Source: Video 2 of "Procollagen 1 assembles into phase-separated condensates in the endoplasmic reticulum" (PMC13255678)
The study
The authors examine how procollagen I is physically organised inside the endoplasmic reticulum before export, using LX-2, an immortalised human hepatic stellate cell line. They made a stable line expressing the collagen chain Col1A1 fused to mNeonGreen (Col1A1-mNG, the tag replacing the N-propeptide) from a doxycycline-inducible promoter.

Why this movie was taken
It is a FRAP (photobleaching) test on a Col1A1-containing structure in a living cell. Gray is Col1A1-mNG fluorescence, the only channel; brighter means more unbleached tagged collagen. The red arrowhead marks the structure chosen for bleaching. Two images are taken before bleaching with a 488-nm laser at full power, then imaging continues. Single panel, confocal microscope, 63× objective, 37°C, 5% CO2. Frames are 2.5 s apart, 65 frames; the printed clock (min:s) runs from 00:00 to 02:40. Scale bar 2 µm. Whether TGF-β was also added to this cell is not stated.

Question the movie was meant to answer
What happens over time to the Col1A1-mNG signal in the marked structure after it is bleached, compared with its unbleached neighbours?

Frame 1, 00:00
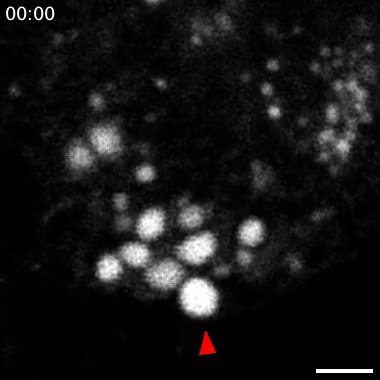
This hepatic stellate cell is holding much of its tagged collagen in compact, roughly round deposits instead of spreading it evenly through the ER. From other work, procollagen I is built in the ER lumen from two Col1A1 chains and one Col1A2 chain. These join at their C-propeptides and fold into a stiff triple helix about 300 nm long, helped by prolyl hydroxylases, PDI and Hsp47, and then leave through TANGO1- and COPII-marked exit sites. Where it waits and in what physical state is the open issue here.

Before bleaching, Col1A1-mNG fills a cluster of bodies about 1 µm across near the cell edge, with smaller puncta elsewhere and only a faint signal between them. The marked body, about 1.3 µm wide, is the brightest and nearly circular, while some neighbours are oval. Roundness would suit a liquid-like condensate, but also a swollen ER compartment, a post-ER carrier or a degradative vesicle; with no membrane or ER marker, this frame cannot separate them.

Bleaching will destroy fluorescence without removing the protein, so any return must come from unbleached Col1A1-mNG arriving from outside or, if bleaching is partial, spreading within the body. Persistent darkness would mean little exchange, through immobile collagen or isolation from a supply.

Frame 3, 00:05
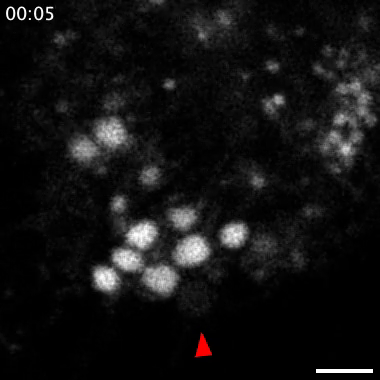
The bleach has destroyed nearly all the mNeonGreen signal in the marked body while presumably leaving its collagen in place: a faint disc of about the original size, at less than a tenth of its displayed brightness at 00:02, remains where the brightest deposit sat. Most of that deposit was clipped at the top of the display, so the true loss is larger, and later recovery judged against it will look too large. No bright sector survives inside it, so mixing within the body could restore little, and substantial recovery would have to draw on unbleached Col1A1-mNG from outside.

The closest neighbours stay bright despite nearly touching it. Over these few seconds, then, they did not share their collagen freely enough with the bleached body to be emptied of signal. Slower exchange remains possible. The two nearest dim by roughly 12% and those farther away mostly less, as stray bleaching would do, although a focus shift could contribute. This first post-bleach image is the baseline, so it says nothing yet about recovery.

The clustered bodies all shift the same general way, by about 0.15 to 0.6 µm, while a pair deeper in the cell moves the opposite way. Stage drift alone cannot do that, and the unequal steps show that the bodies are not locked into one rigid array. Whether they drift or are pulled by the cytoskeleton is unclear.

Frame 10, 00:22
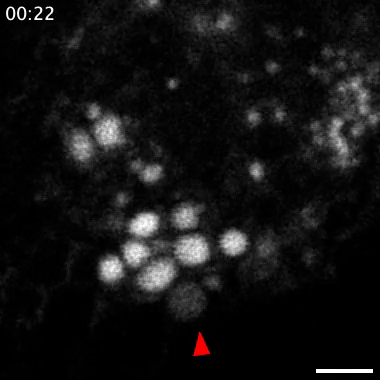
The bleached body is regaining Col1A1-mNG signal, so at least part of its collagen probably exchanges with an unbleached pool outside. Its barely visible disc brightens gradually from 00:05 to 00:22, though it remains far dimmer than its neighbours. The signal returns across the whole disc, with no bright rim or side. This fits entry that is slow compared with mixing inside, although molecules entering from above or below could look similar. Refocusing, or some mNeonGreen leaving a reversible dark state, could also contribute.

No neighbour merges with the body or visibly empties into it, so a diffuse ER-lumen pool is a plausible source. Faint strands near the cell edge may be ER tubules, but nothing shows that they connect to it.

Two unbleached neighbours press together around 00:17–00:20 and are distinct again by 00:22. Contact therefore need not cause coalescence: membranes or slow-fusing material could keep them apart, or they may only have overlapped in depth.

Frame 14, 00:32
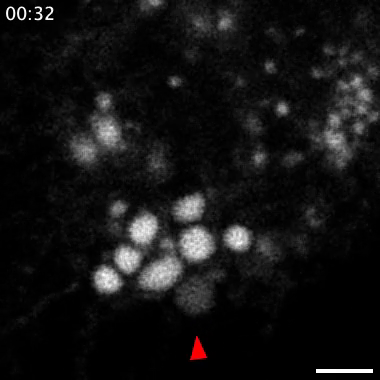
The bleached body is still taking up Col1A1-mNG, more slowly than at first: its disc is about a fifth brighter at 00:32 than at 00:22, yet reaches only about a quarter of its displayed pre-bleach level, while its close neighbours stay bright. A small early-arriving fraction followed by slower exchange with an outside pool would fit. Some early return could still be mNeonGreen leaving a dark state. In other work GFP on nearly immobile histones switched back within seconds (PMC4169462), so a gain still running 27 s after the first post-bleach image favours arriving collagen, although the rate for mNeonGreen here is unknown.

The unbleached bodies look deformable. The large one above the bleached body goes from broad to upright oval by 00:27, then rounds again by 00:32, and another elongates and briefly shows a thin tail at 00:30. Surface tension of a liquid-like content or of an enclosing membrane could restore roundness, though tilting could mimic it. The tail might be an ER tubule, but nothing proves continuity.

A smaller body farther inside the cell blurs and fades from 00:25, most likely by leaving the focal plane rather than dissolving or being secreted. No bodies visibly fuse.

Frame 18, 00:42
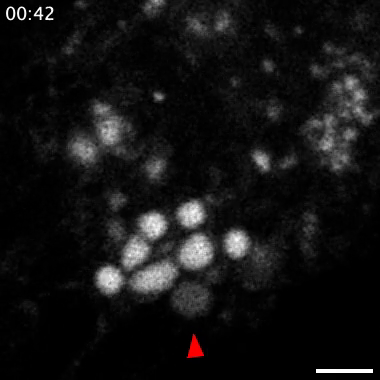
The bleached body's recovery nearly stalls over these ten seconds: about 37 s after the first post-bleach image it is an evenly dim disc, scarcely brighter than at 00:32, though three times as bright as just after bleaching. Its outline is crisp by 00:42, so poor focus does not explain the dimness. A quickly exchanging part may be largely replaced, leaving collagen that exchanges more slowly with outside pools; slow collagen movement and a barrier around the body remain equally possible.

Two unbleached bodies farther along the cluster press together at 00:37–00:40, with signal bridging them, yet are distinguishable again at 00:42. This second transient contact without visible fusion suggests a membrane or slow-fusing contents, unless they merely overlapped in depth. The uppermost body stretches at 00:35 and rounds within about 5 s, again consistent with surface or membrane tension, or with tilting.

Deeper in the cell, a faint punctum closes on a brighter one and they appear as one elongated spot by 00:42. These small carriers or ER deposits may have docked or fused; the movie cannot yet distinguish these.

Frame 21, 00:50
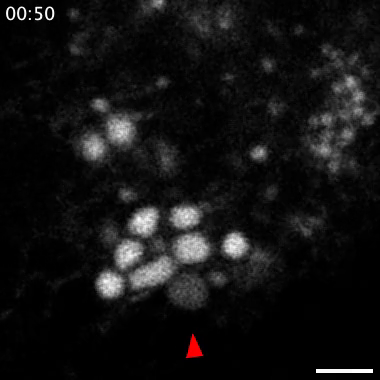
The bleached body gains at most a little Col1A1-mNG in these seconds: 45 s after the first post-bleach image it is an even disc at about a quarter of its displayed pre-bleach level, even though the elongated neighbour lies against it, the large round one sits close by, and both stay bright. Side-by-side contact therefore does not give the collagen a fast route between bodies. A small punctum becomes distinct beside the bleached body by 00:50, but a faint signal was already there and it does not visibly deliver collagen.

Shape responses differ among the bodies. The large neighbour passes from upright to nearly round to broad within about 8 s, whereas the elongated one narrows into a blunt rod without rounding. A freely relaxing, low-viscosity droplet should not hold that shape, so crowding, an enclosing membrane, cytoskeletal force or stiff contents probably constrains it.

Deeper inside, the elongated spot formed by two puncta becomes compact by 00:50, which favours fusion, although overlap in depth remains possible.

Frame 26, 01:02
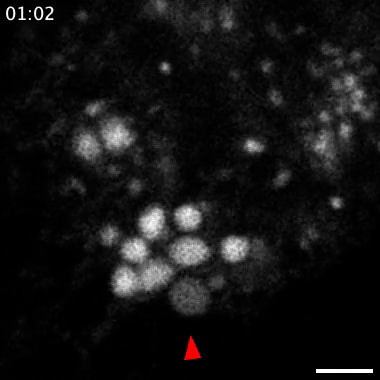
The bleached body takes up more Col1A1-mNG in this interval: between 00:50 and 01:02 its even disc brightens by about one-seventh, to nearly 30% of its displayed pre-bleach level. The gain spreads across the whole disc, with no bright patch where a neighbour touches it. The small punctum beside it persists without merging or visibly delivering collagen. Slow exchange with a pool too faint or diffuse to follow, probably the ER lumen, fits better than delivery from any one body.

The rod-shaped neighbour keeps its shape until about 00:55, then shortens into a broader, dimmer oval by 01:02. This could be delayed relaxation of a viscous body, but the blurring and dimming favour tilting or movement in depth. The end body shifts inward by roughly half a micrometre and presses against it, yet a boundary remains, so fusion is not shown.

The large neighbour alternates between broad, upright and broad again. That weakens my earlier suggestion that surface tension was restoring its roundness: simple relaxation should not reverse repeatedly, so rotation of a non-spherical body or changing forces from its surroundings is more likely.

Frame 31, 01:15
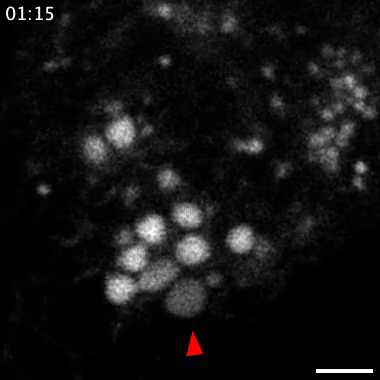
The bleached body goes on regaining collagen slowly: 70 s after the first post-bleach image its even disc is about a tenth brighter than at 01:02, at nearly a third of its displayed pre-bleach level. So sustained a rise is hard to explain by mNeonGreen leaving a dark state alone and points to unbleached Col1A1-mNG coming in. The elongated neighbour dims over the same interval, so matching brightness between these two would not by itself mean recovery. Movement in depth probably explains that dimming, although slow collagen loss cannot be excluded. This neighbour is elongated again by 01:15, so its earlier shortening was probably not viscous relaxation. The end body has edged away from it by about 0.2 µm and the two remain distinguishable, so their contact has not ended in fusion.

Another body sharpens above the cluster from 01:05 to 01:12, probably by entering focus rather than condensing anew.

Small carriers or ER deposits are more mobile. One punctum near the cell edge travels about 1 µm and resolves into two by 01:10, through separation or reorientation of a pair. On the opposite side, puncta at 01:12 and 01:15 lie about 1.3 µm apart; if they are the same object, roughly 0.5 µm/s would suit motor transport.

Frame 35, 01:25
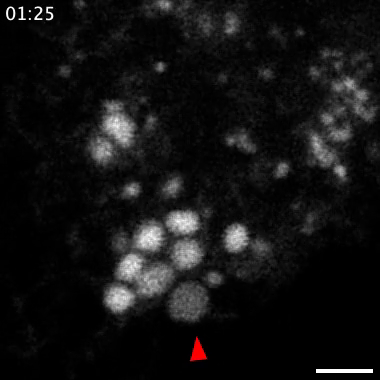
The bleached body's recovery is slow here: 80 s after the first post-bleach image its even disc is only about 5% brighter than at 01:15, a drift barely larger than frame-to-frame flicker but in the same direction as before. The small punctum beside it sharpens but stays separate, so it is still not a visible source.

The elongated neighbour helps with the earlier doubt about dimming. It is faintest and most blurred at 01:17, then partly regains signal and definition by 01:20–01:25, which favours movement in depth over collagen loss.

The top body of the cluster flattens at 01:17 and keeps its broad shape through 01:25 while closing on the large round neighbour. They press together without visibly joining. Crowding could flatten a soft body, but the change begins before close contact, so rotation or pulling is also plausible.

On the other side, two puncta reorient and move about 0.8 µm toward the group of small, closely packed deposits, appearing as one spot from 01:20; fusion and overlap look alike here.

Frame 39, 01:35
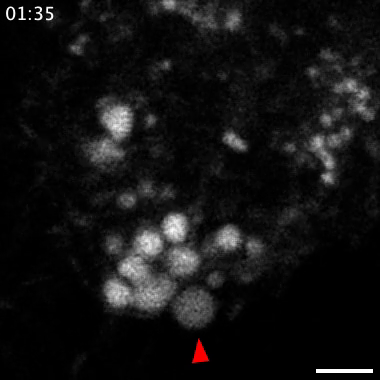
The bleached body's recovery pauses: 90 s after the first post-bleach image Col1A1-mNG is evenly dim, at about a third of its displayed pre-bleach level and scarcely above 01:25. There is no bright edge even where the elongated neighbour lies against it. Several neighbours also dim or blur in these frames, so a small shift in depth could be hiding a slow gain. The small punctum beside it is lost at 01:27–01:30, then a faint one reappears in nearly the same place by 01:32. With no accompanying gain in the bleached body, movement in depth explains this better than cargo delivery.

The top body rounds by 01:30 and becomes upright by 01:35, although it stays about as close to its neighbour. Its flattening was therefore reversible without the two moving apart, so pressure from that neighbour is not enough to explain it; rotation or another force could produce the same sequence. The body set apart from the cluster shows a faint extension at 01:32 and another on a different side at 01:35, possibly transient ER tubules or passing carriers.

On the opposite side, puncta line up as an apparently continuous rod at 01:32 and look beaded again by 01:35. A collagen-containing tubule or carriers sharing a cytoskeletal track could explain this; fusion and fission are not established.

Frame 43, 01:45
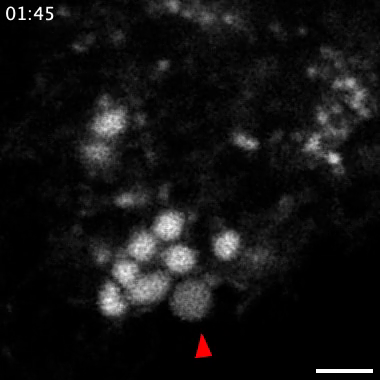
The bleached body brightens again: between 01:35 and 01:45 its disc gains about one-eighth, most of it by 01:40, and reaches nearly 40% of its displayed pre-bleach level. The large and elongated neighbours brighten as well, so part of this step is probably a return toward better focus; added to the flat stretch before it, it amounts to the same slow uptake. The small neighbouring punctum is a faint patch against its edge by 01:45. No bright spot or rim develops there, so even this contact shows no rapid local delivery.

The unbleached bodies repeat their contact without coalescence. Around 01:40 the elongated neighbour and the body above it appear joined by a broad bridge of signal, but a boundary separates them again by 01:42 and persists at 01:45. The end body stretches toward the same group at 01:40, rounds by 01:42, then becomes upright and more separate. Crowding or cytoskeletal pulling could drive this, although rotation and overlap in depth remain possible.

On the opposite side, the beaded rod shows a gap at 01:42, with a bright punctum standing apart. This favours separate carriers or deposits over one evenly filled tubule, but a thin, weakly labelled connection could remain.

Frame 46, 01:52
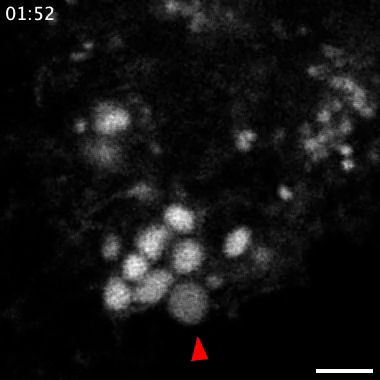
The bleached body pauses in its recovery over these seconds: about 107 s after the first post-bleach image it is an even disc, no brighter than at 01:45 beyond flicker. The small punctum that lay against its edge at 01:45 stands apart by 01:50 and remains distinct at 01:52, with no bright spot left behind. That contact therefore ended without visible fusion or bulk delivery, although transfer of a few molecules would be missed.

The unbleached bodies shift together by roughly 0.3–0.5 µm, while the bleached one stays nearly in place or moves slightly the other way. Because another deposit deeper in the cell also hardly moves, stage drift does not explain this. A shared ER or cytoskeletal environment probably carries the neighbours, with the bleached body only loosely coupled to them.

The body set apart from the cluster becomes a tilted oval by 01:50 and keeps that shape at 01:52 without touching neighbours. Crowding by other labelled bodies therefore cannot explain its elongation; pulling, an unlabelled obstacle or rotation could.

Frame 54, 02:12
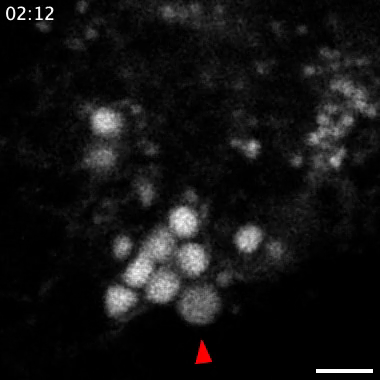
The bleached body keeps drawing in unbleached collagen, but slowly: about 127 s after the first post-bleach image its even disc has gained a further 5–7% since 01:52 and stands near 40% of its displayed pre-bleach level. The small punctum beside it spreads into a faint streak around 02:05–02:10 and is compact again by 02:12, perhaps signal in an ER tubule, but no step in the body's signal follows.

The bleached body now moves about 0.4 µm in the same direction as several neighbours, so my earlier suggestion that it is only loosely coupled to them is weakened. They probably share an ER or cytoskeletal environment.

Two unbleached bodies press together from about 01:57 and share a broad bridge of signal that is still there at 02:12, their longest contact so far. They keep different brightness and a narrowed waist, so full mixing has not occurred, although partial fusion or overlap in depth remains possible. The elongated neighbour keeps its oval shape until about 02:05, then rounds by 02:10. Slow relaxation or release of a pulling force would fit, as would rotation, given its earlier reversals.

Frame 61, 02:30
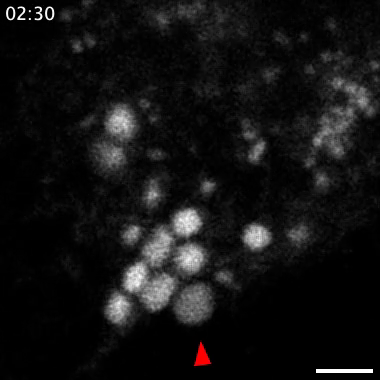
The bleached body's recovery is slowing: 145 s after the first post-bleach image its even disc is only a few percent brighter than at 02:12, within flicker, and remains far below its pre-bleach level. At 02:15 the neighbour with the variable shape broadens toward it and they touch, but no bright edge forms before they part. The small punctum beside the bleached body smears into a faint streak by 02:17 and is compact again by 02:25, again without visible delivery.

The two unbleached bodies bridged at 02:12 are pulling apart at 02:15 and have a clear boundary by 02:17, so that contact was probably apposition or overlap in depth, not lasting fusion. Each keeps its own brightness, as expected if a membrane or very slow-mixing contents separate them.

The neighbour that had rounded by 02:10 is a tilted oval again by 02:30, which weakens my suggestion of slow relaxation. The body set apart from the cluster also switches its long axis between 02:17 and 02:25 without touching labelled neighbours, favouring rotation or changing local forces.

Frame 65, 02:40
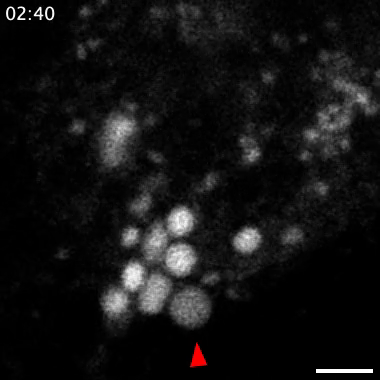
By the end of the movie the bleached body has regained part of its Col1A1-mNG signal, slowly and incompletely. At 02:40, 155 s after the first post-bleach image, it is an even disc about 55% as bright as its neighbours, although it began as the brightest. It has won back about 36% of the displayed loss, and the true fraction is lower because its pre-bleach signal was clipped. The rise was fastest in the first half minute and nearly flat over the last 25–30 s, but flicker and the short record leave a plateau unproven. The neighbours dim by roughly 7% after the bleach, too little to create the recovery by comparison, and a gain lasting two minutes outlasts the seconds reported for GFP dark-state return (PMC4169462), so incoming unbleached collagen is the better explanation. A slowly exchanging pool, probably ER-luminal, plus a fraction that is immobile or poorly connected to it, would fit; the movie cannot separate slow-moving collagen from a limiting membrane.

Two unbleached neighbours share a broad bridge at 02:32–02:35 and are distinct by 02:40, again without lasting fusion. Deeper inside, another pair appears as one elongated body only at 02:40, so fusion and overlap in depth remain open.

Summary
This hepatic stellate cell concentrates tagged procollagen in roughly micrometre-sized bodies, with smaller mobile puncta elsewhere. From other work, procollagen folds in the ER lumen and leaves through TANGO1/COPII exit sites; without ER or exit-site markers, the movie cannot place these bodies on that route. In a companion LysoTracker recording, similar bodies almost never overlap acidic organelles, which makes degradative vesicles less likely.

At 00:00–00:02 the marked body is the brightest, with most of its area clipped at the top of the display. By 00:05 bleaching has removed more than nine-tenths of its displayed Col1A1-mNG signal, presumably leaving the collagen in place. Signal then returns evenly across the disc, fastest in the first half minute, with pauses around 00:32–00:50 and 01:25–01:35, and nearly flat by the last 25–30 s. The body keeps its 1.3 µm size and round outline, so it neither disperses nor grows by merging.

Neighbours stay brighter while jostling, changing shape and touching, as at 00:37–00:42 and 01:57–02:17, then separate again. The likeliest picture is slow exchange of some collagen with an outside pool, probably ER-luminal, without bulk sharing between touching bodies.

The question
The marked body falls to about 8% of its displayed pre-bleach level (00:02 versus 00:05), then climbs to about 20% at 00:22, 32% at 01:15 and 42% at 02:40. That is about 36% of the displayed loss, an upper limit because of the clipping, and leaves it about 55% as bright as its neighbours. One exponential fits with a time constant near 80 s, but the early rise is faster than that. Most neighbours lose some signal, the nearest two about 12% at the bleach and the group roughly 7% afterwards, but none shows this loss and return.

The movie answers clearly what the signal does, but only partly what this means. A rise over two minutes favours real exchange over dark-state return, which took seconds for GFP (PMC4169462). Incomplete recovery suggests limited or slow exchange, yet no plateau is established. Slow collagen movement, a limiting membrane and a small supply remain unseparated, and one body gives no reliable mobile fraction.

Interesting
1. Signal returns across the whole disc without a bright rim (00:22–02:40); the centre is never dimmer than the edge after the first moments. Entry may be slower than internal mixing, implying mobile contents; moderate confidence, since depth blur or dye reactivation would look similar. Bleaching half a body would test mixing, and bleaching fixed cells would test reactivation.

2. Neighbours touch repeatedly, once for about 15 s, without lasting fusion, and some remain oval or change their long axis. Yet in a companion recording of another cell, two comparable bodies join and round into one within about 20 s, so refusal to fuse is not a fixed property. Here the bodies may only overlap in depth, or membranes or viscous contents may keep them apart while outside forces deform or rotate them. I am fairly confident of the separations, less so of the cause. Fast volumetric imaging with an ER-membrane marker, with and without microtubule or actin disruption, would test this.

3. Deeper in the cell, a persistent, reticulated group of small puncta differs from the large round bodies, with mobile puncta nearby (paired at 01:15 and 01:52). It could be Golgi, exit sites or another ER region; low confidence. Sec31, TANGO1 and GM130 markers would identify it, and photoconvertible Col1A1 would show whether the bodies supply it.

